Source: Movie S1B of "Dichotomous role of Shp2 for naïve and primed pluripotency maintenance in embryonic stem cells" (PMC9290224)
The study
The authors culture mouse embryonic stem cells in naïve or primed pluripotency conditions and test what the tyrosine phosphatase Shp2 does in each state.

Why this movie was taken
It is part of the basic description of the cells before Shp2 is altered. Wild-type ESCs of the OG2 line carry GFP under an Oct4 promoter lacking its proximal enhancer, used as a reporter of the naïve state. Standard naïve medium contains LIF (leukemia inhibitory factor) plus two inhibitors, of Mek1 and Gsk3β ("2i"). Here, as the label says, cells get LIF only, without 2i; companion movies show LIF+2i and no LIF. Single panel, live fluorescence, GFP in green, same field throughout. About one image per hour; the printed clock runs from 0 to 58 h in the usable frames (printed total 80 h). Scale bar 250 µm.

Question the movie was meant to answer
How do the GFP signal and the form of cells and colonies behave over time in LIF without the two inhibitors?

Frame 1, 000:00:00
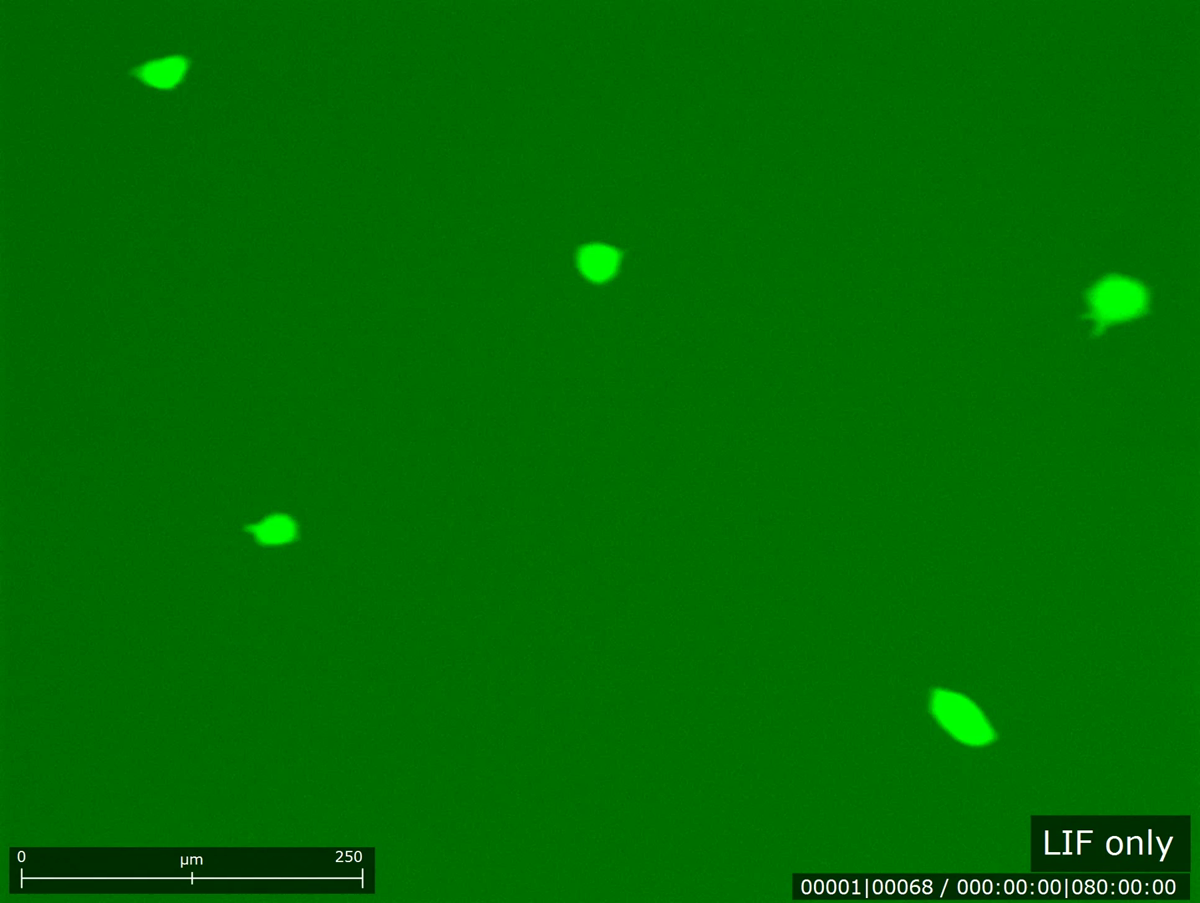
These are mouse embryonic stem cells poised between self-renewal and leaving naïve pluripotency. In other work, LIF acts through its receptor and gp130 to activate Jak-Stat3, which sustains naïve factors such as Klf4 and Tfcp2l1, but it also feeds Ras-Erk through Shp2 [PMC3924847]. Autocrine Fgf4 drives Erk as well, pushing cells toward the primed state, while Gsk3β limits β-catenin and so leaves Tcf3 free to repress naïve genes [PMC6509416]. 2i blocks both of those brakes. Here they are left on, so the movie asks whether LIF alone can hold the state. The reporter, lacking the proximal enhancer, relies on Oct4's distal enhancer, which is the naïve-active one.

At the start, all five visible cells or small clusters carry strong GFP, so they enter the test with the naïve reporter on. They sit far apart, and at roughly 40–60 µm in length each could be one spread cell or a few packed together. Several extend short, pointed protrusions and one is spindle-shaped, suggesting they have attached and are probing the substrate; one is nearly round. No domed colonies exist yet. GFP-negative cells would be invisible, the signal is saturated over almost half of the cell area, and stable GFP would outlast promoter shutdown, so early loss could be hidden.

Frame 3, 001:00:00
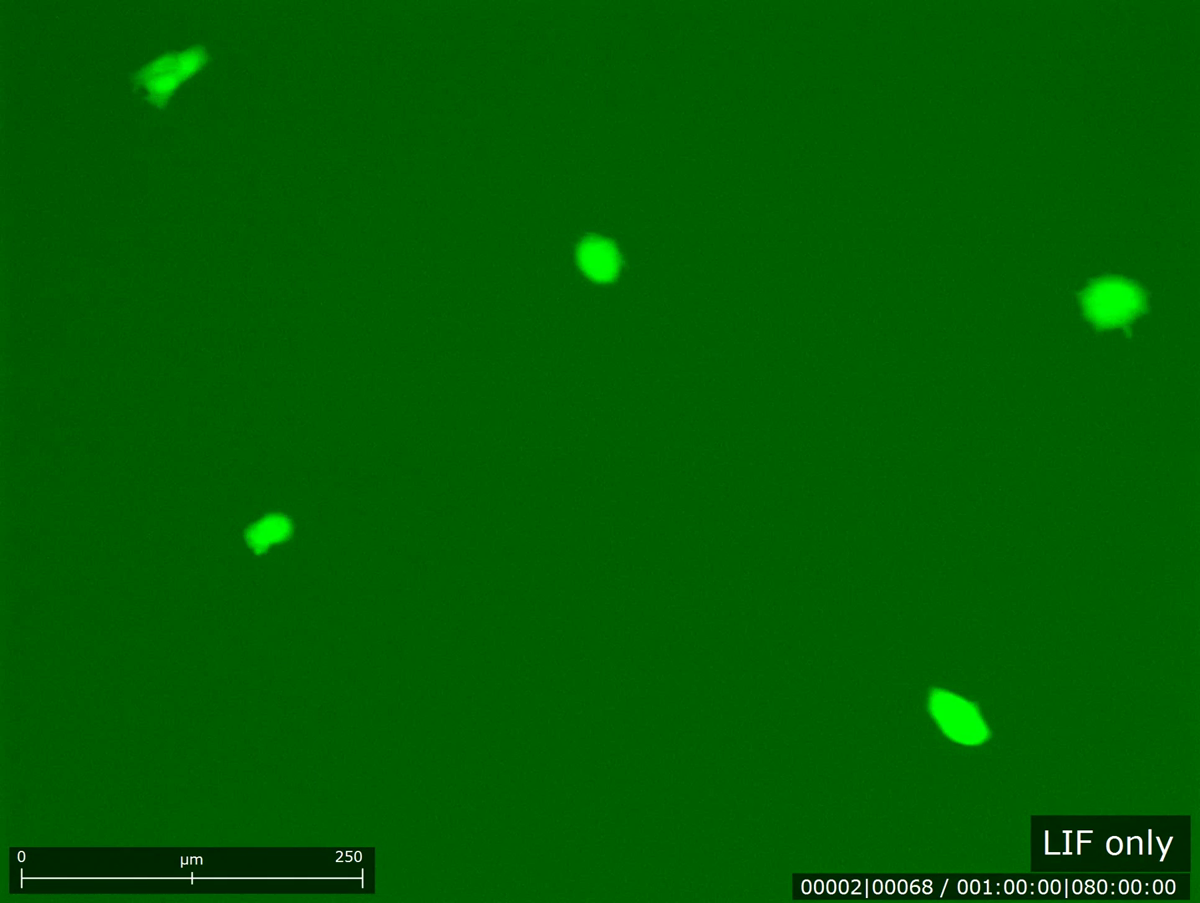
The cells are remodelling their cytoskeleton and attachments within the hour, while staying where they are. The cell or small cluster nearest the upper left corner changes most: it flattens from a compact body into a ragged, elongated sheet, reaching from about 45 to 55 µm, probably by actin-driven protrusion anchored through integrins. Its GFP is now dimmer and streaked by darker lines. Spreading would thin the cytoplasm and dilute the signal per area, so this need not mean the promoter has shut down; the lines could be folds or boundaries between two or more cells.

The lower left cell has lost its pointed process and bulges on another side, and the rightmost one has swapped its long process for short spikes around its edge, so these protrusions are exploratory and short-lived. The spindle-shaped cell barely changes. The other four remain strongly GFP-positive; one hour without 2i is too short for stable GFP to reveal naïve exit. No division is clear.

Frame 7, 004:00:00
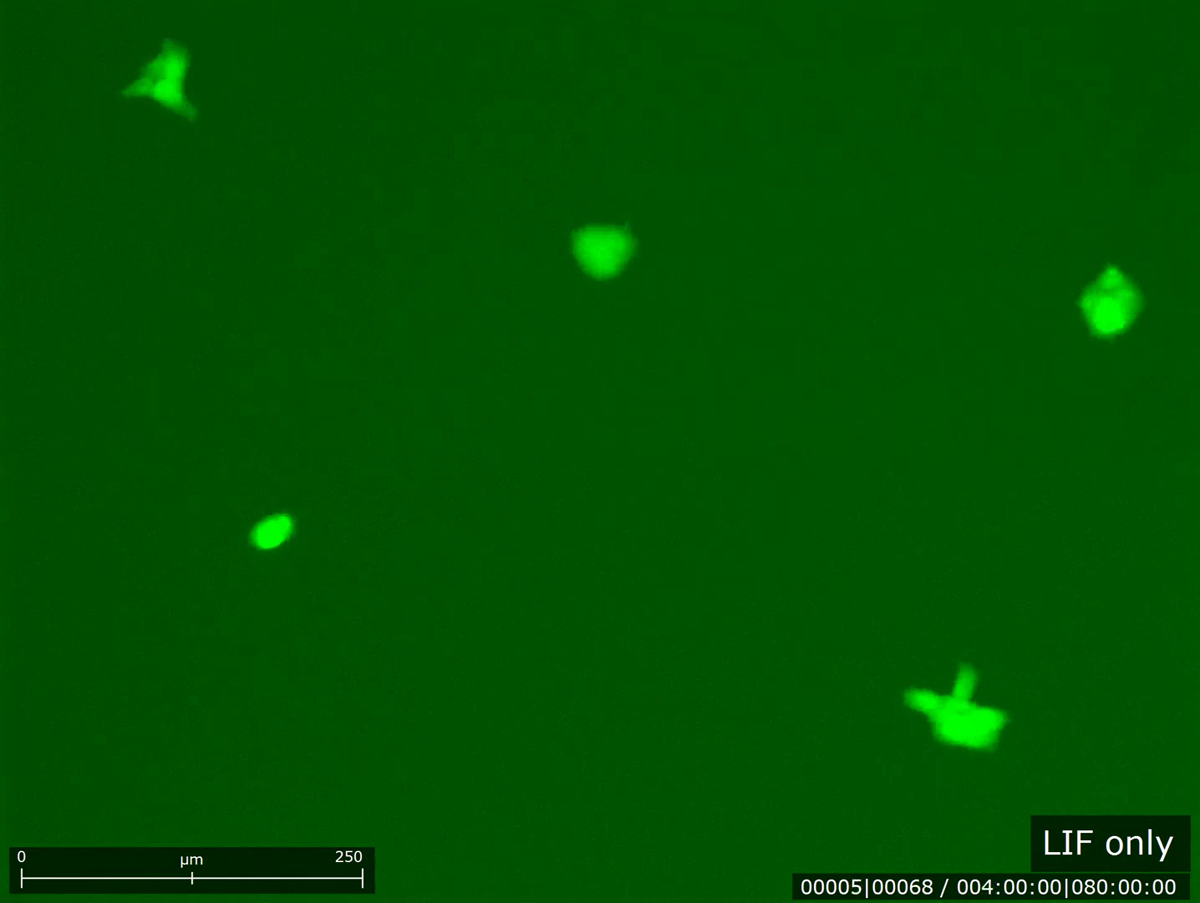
The cells keep spreading and reshaping, and internal outlines now suggest that several of the bright bodies are small clusters. The former "spindle-shaped cell" is probably one of these. By 2 h it contracts into rounded lobes with a separate-looking ball about 15 µm across, roughly the size of one rounded ESC. By 3 h the group has flattened again, and at 4 h it carries two blunt arms. Rounding then respreading fits mitosis, but brief detachment or large blebs would look similar, and hourly images show no clear daughter pair. The lower left body briefly shows a small round lobe at 3 h, then becomes a compact oval, with the same ambiguity.

The upper left group pulls into three points, while the central body widens from about 35 to 46 µm and dims. Spreading probably thins its GFP, and the background fell too, so this is weak evidence for reporter shutdown. All five remain GFP-positive, with no domed colony yet.

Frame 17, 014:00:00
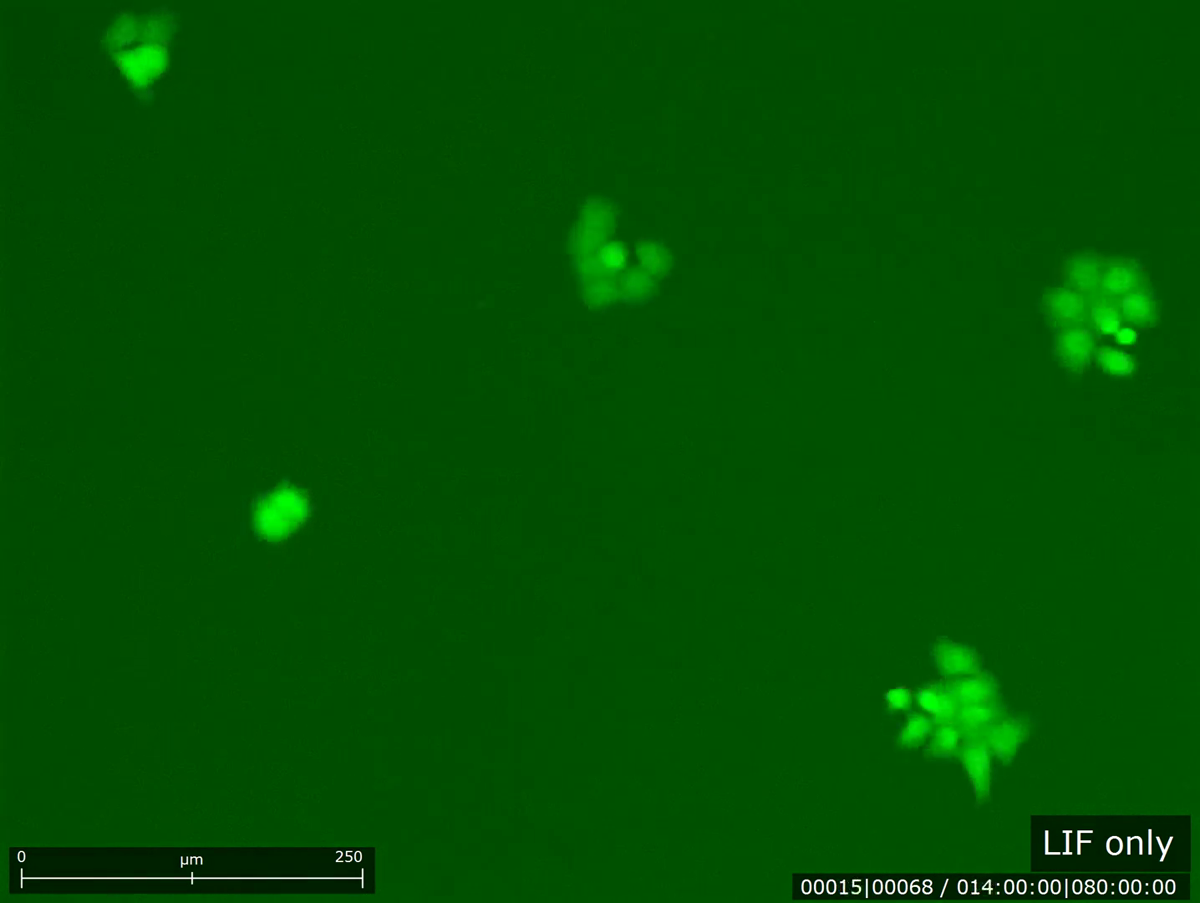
The small clusters open into flat, loosely packed colonies, combining spreading with probable proliferation. The rightmost colony grows from about 50 to 85–95 µm and now resolves into roughly nine cells, and the lower right one into about eleven. One ESC cycle (around 12 h in other work) could supply only about a doubling, so both were probably already multicellular at 4 h. The lower left body stays compact until 6 h, extends a process, then becomes two-lobed, probably a pair of cells.

Spreading is gradual, but gaps between cells appear mainly after 12 h, suggesting weaker cadherin-based compaction, although sharper focus could contribute. The central group throws out a small ball at 9 h, then re-forms as a lobed sheet. Small bright round bodies at 14 h could be mitotic or dying cells.

All visible cells remain GFP-positive. Flattening probably explains much of the dimming, but the upper left group's dim cells beside brighter ones could also reflect uneven reporter activity.

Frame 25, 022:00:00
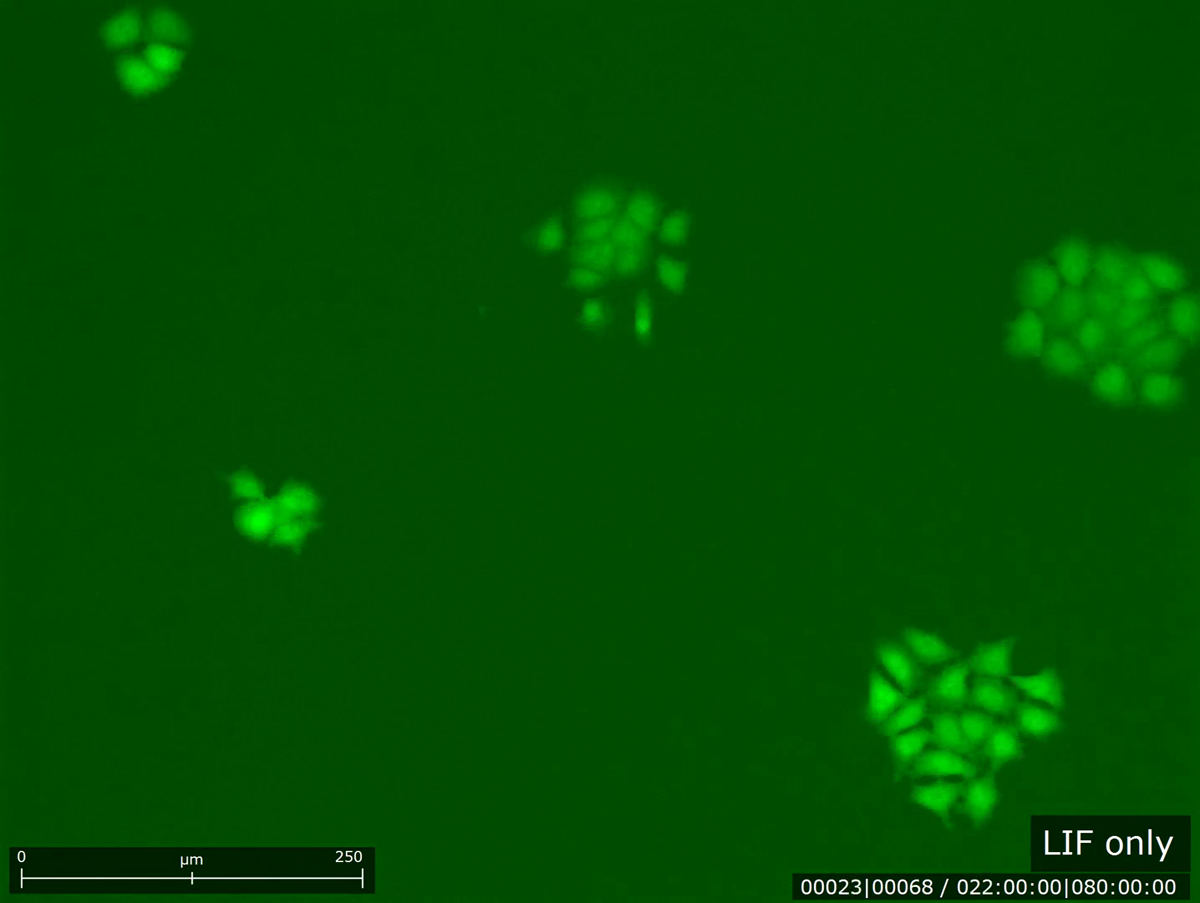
The ESCs proliferate in near-synchronous rounds within colonies. At 15 h many cells in the two right-hand colonies round into bright balls, some about 20 µm across and others smaller and paired, as expected of mitotic cells and new daughters. Most have respread by 17 h. By 22 h the rightmost colony has nearly doubled, from nine to about seventeen cells, while the lower right one has grown from eleven to about sixteen, so some of its cells skipped this round. This supports mitosis for most of the round bodies in question at 14 h. The lower left pair becomes four cells after rounding at 18–19 h, and the central colony goes from about seven to fourteen between 19 and 22 h. Such timing probably reflects shared ancestry, while the upper left group stays at about four, perhaps cycling more slowly.

Daughters stay flat: the rightmost colony forms a close sheet, while lower right cells are angular with gaps, suggesting variable adhesion. All visible cells retain GFP. Rounded cells brighten and then dim on respreading, so thickness strongly affects the signal, and modest dimming does not establish naïve exit.

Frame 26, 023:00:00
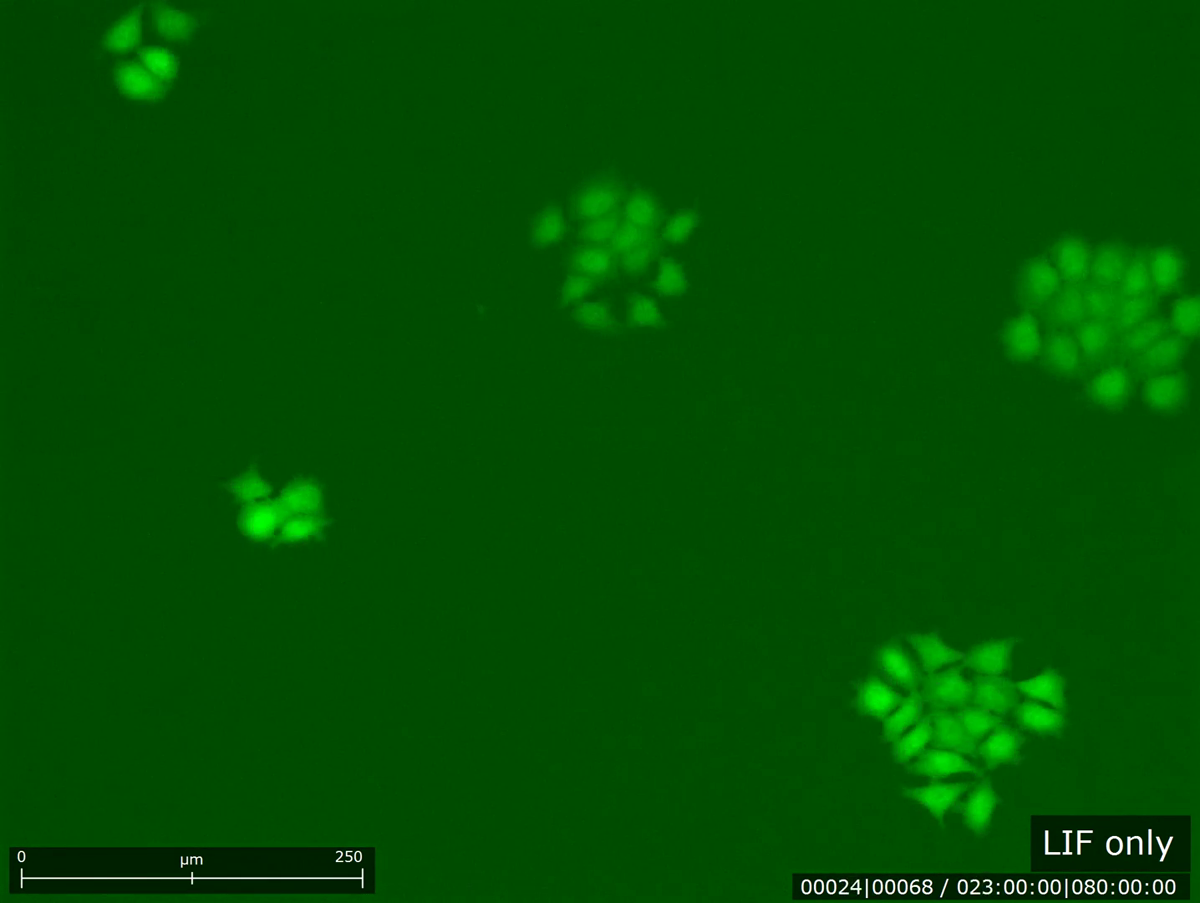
The ESCs are between rounds of division, reshaping and shifting against their neighbours without adding visibly to their number. No cell clearly rounds up and splits, as expected if most are in interphase after the recent mitoses. I count about sixteen cells in the lower right colony at both times.

Its edge cells change most: one at the left rounds and bulges outward, while one at the top and one at the bottom draw out sharp corners. In the central colony, the spindle-shaped edge cell broadens and a gap opens beside the interior cells. The upper two cells of the upper left group become pointed and pull apart. Actin-driven protrusion and contraction, with weak cell-cell adhesion, probably explain this. The rightmost colony remains a close sheet.

All visible cells keep GFP, with no clear colony-wide change, so there is no new evidence of naïve exit.

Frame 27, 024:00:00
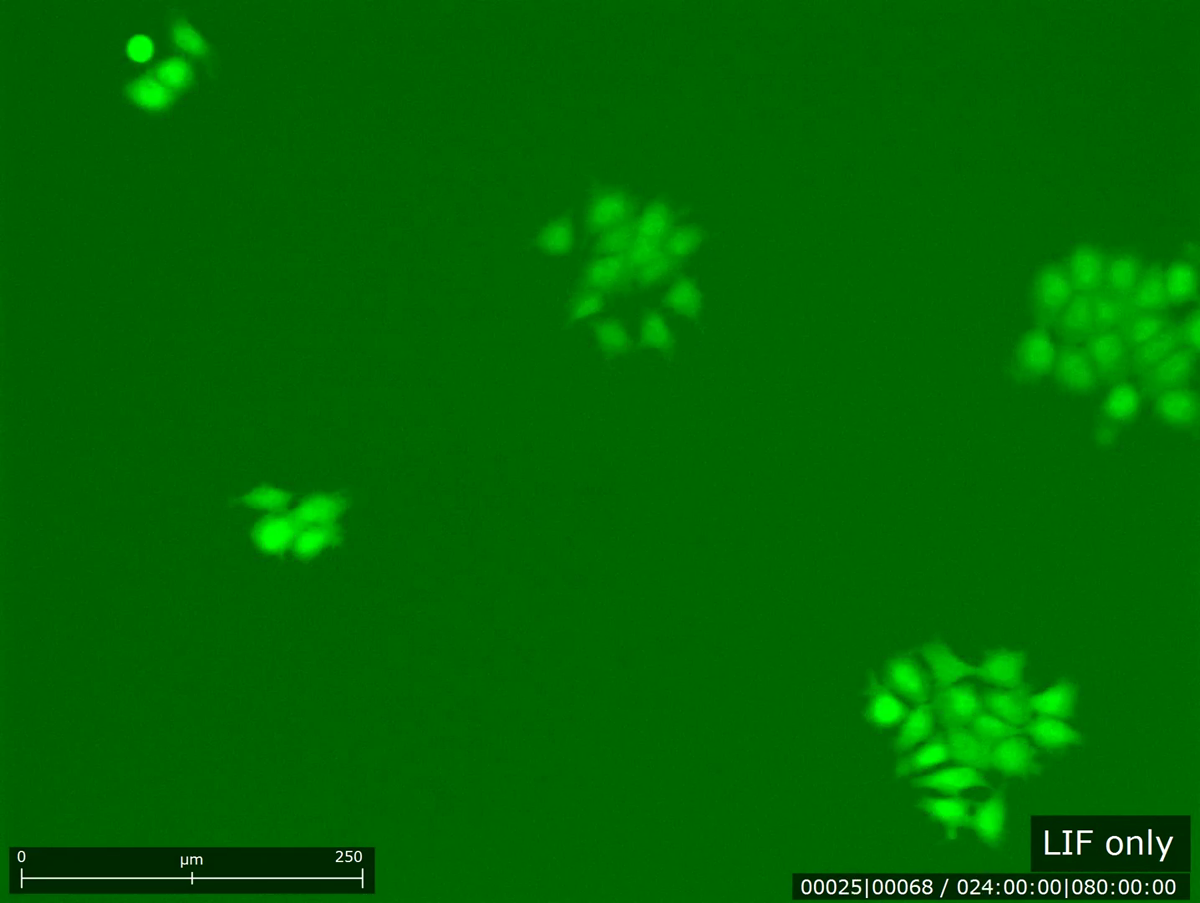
One cell of the upper left group is probably entering mitosis. Its pointed upper left member has pulled in its extensions within the hour and become a smooth, bright ball about 20 µm across, matching the rounded cells of the earlier division round. In other mitotic cells, loosened focal adhesions, a stiffened actomyosin cortex and raised internal pressure drive such rounding. No daughters are visible yet, so detachment or early death remains possible. If it divides, this group is still cycling, but later than the other colonies.

The lower right colony stays at about sixteen cells. Its left edge cell rounds and brightens further but keeps fine spikes, perhaps retraction fibres before mitosis. Along the bottom, a gap opens with thin strands still linking neighbours, so these cells pull apart while retaining some contacts. A small, dim body appears beside the rightmost colony, possibly a bleb or cell fragment.

All visible cells keep GFP. Background rises in the same hour as the whole field shifts by about 13 µm, as if the dish had been handled, perhaps to give fresh medium and LIF; the general brightening therefore does not show stronger reporter activity.

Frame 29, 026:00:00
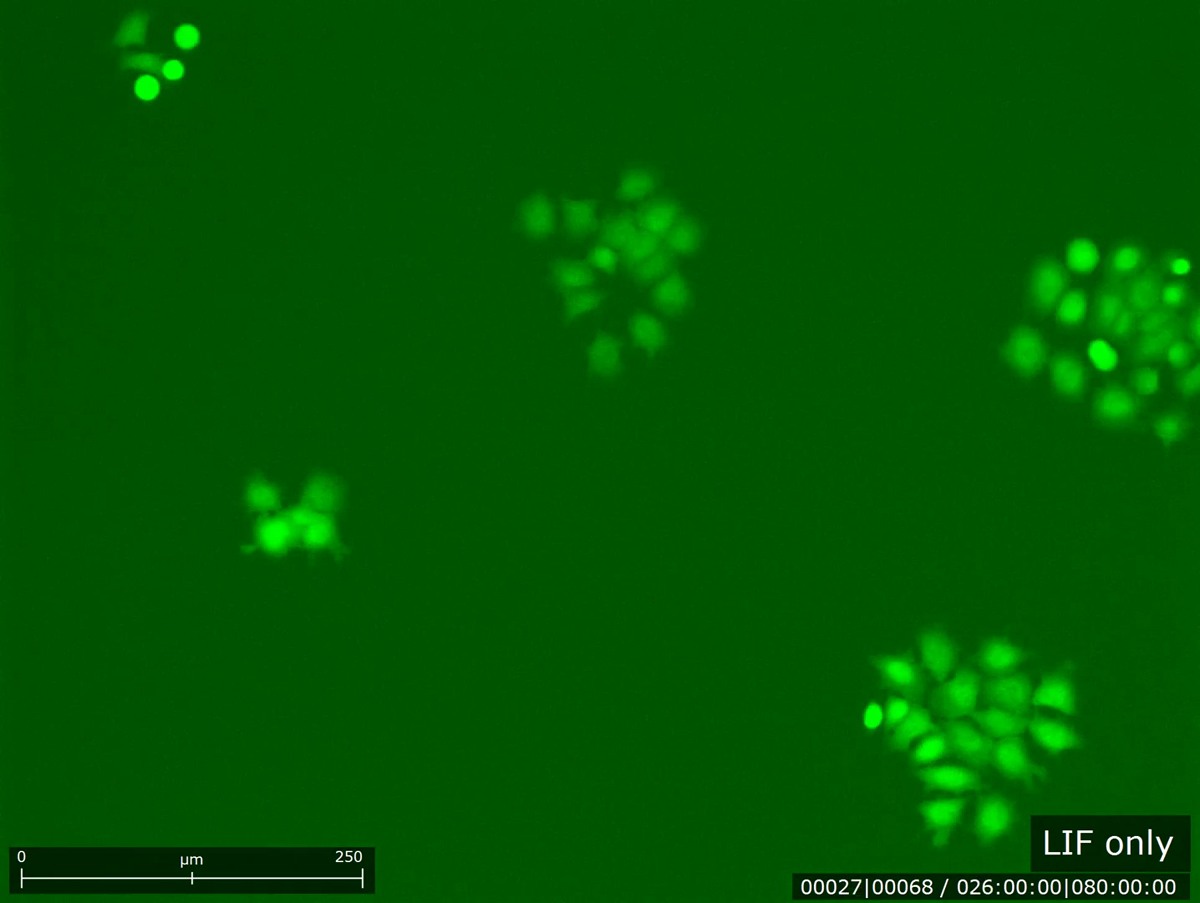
The ESCs have begun another wave of division. In the upper left group, the suspected mitotic ball gave rise within an hour to two smaller, flattened cells, confirming mitosis. The other three cells are now round and bright, so this late-dividing group is nearly synchronous, probably through shared ancestry. The rounded left edge cell of the lower right colony has also split, into two small cells side by side.

In the rightmost colony, an edge cell rounds at 25 h and two smaller cells occupy its place at 26 h; a two-lobed bright body inside is probably in late mitosis. This comes about 11 h after the colony's 15 h round, close to one ESC cycle. Gaps now loosen its formerly close sheet, probably as rounding cells pull away from neighbours. The central colony produces a pair that respreads well apart, suggesting weak cohesion, while the lower left four reshape without clear division.

GFP persists through division; daughters dim as they flatten, so naïve exit remains unproven.

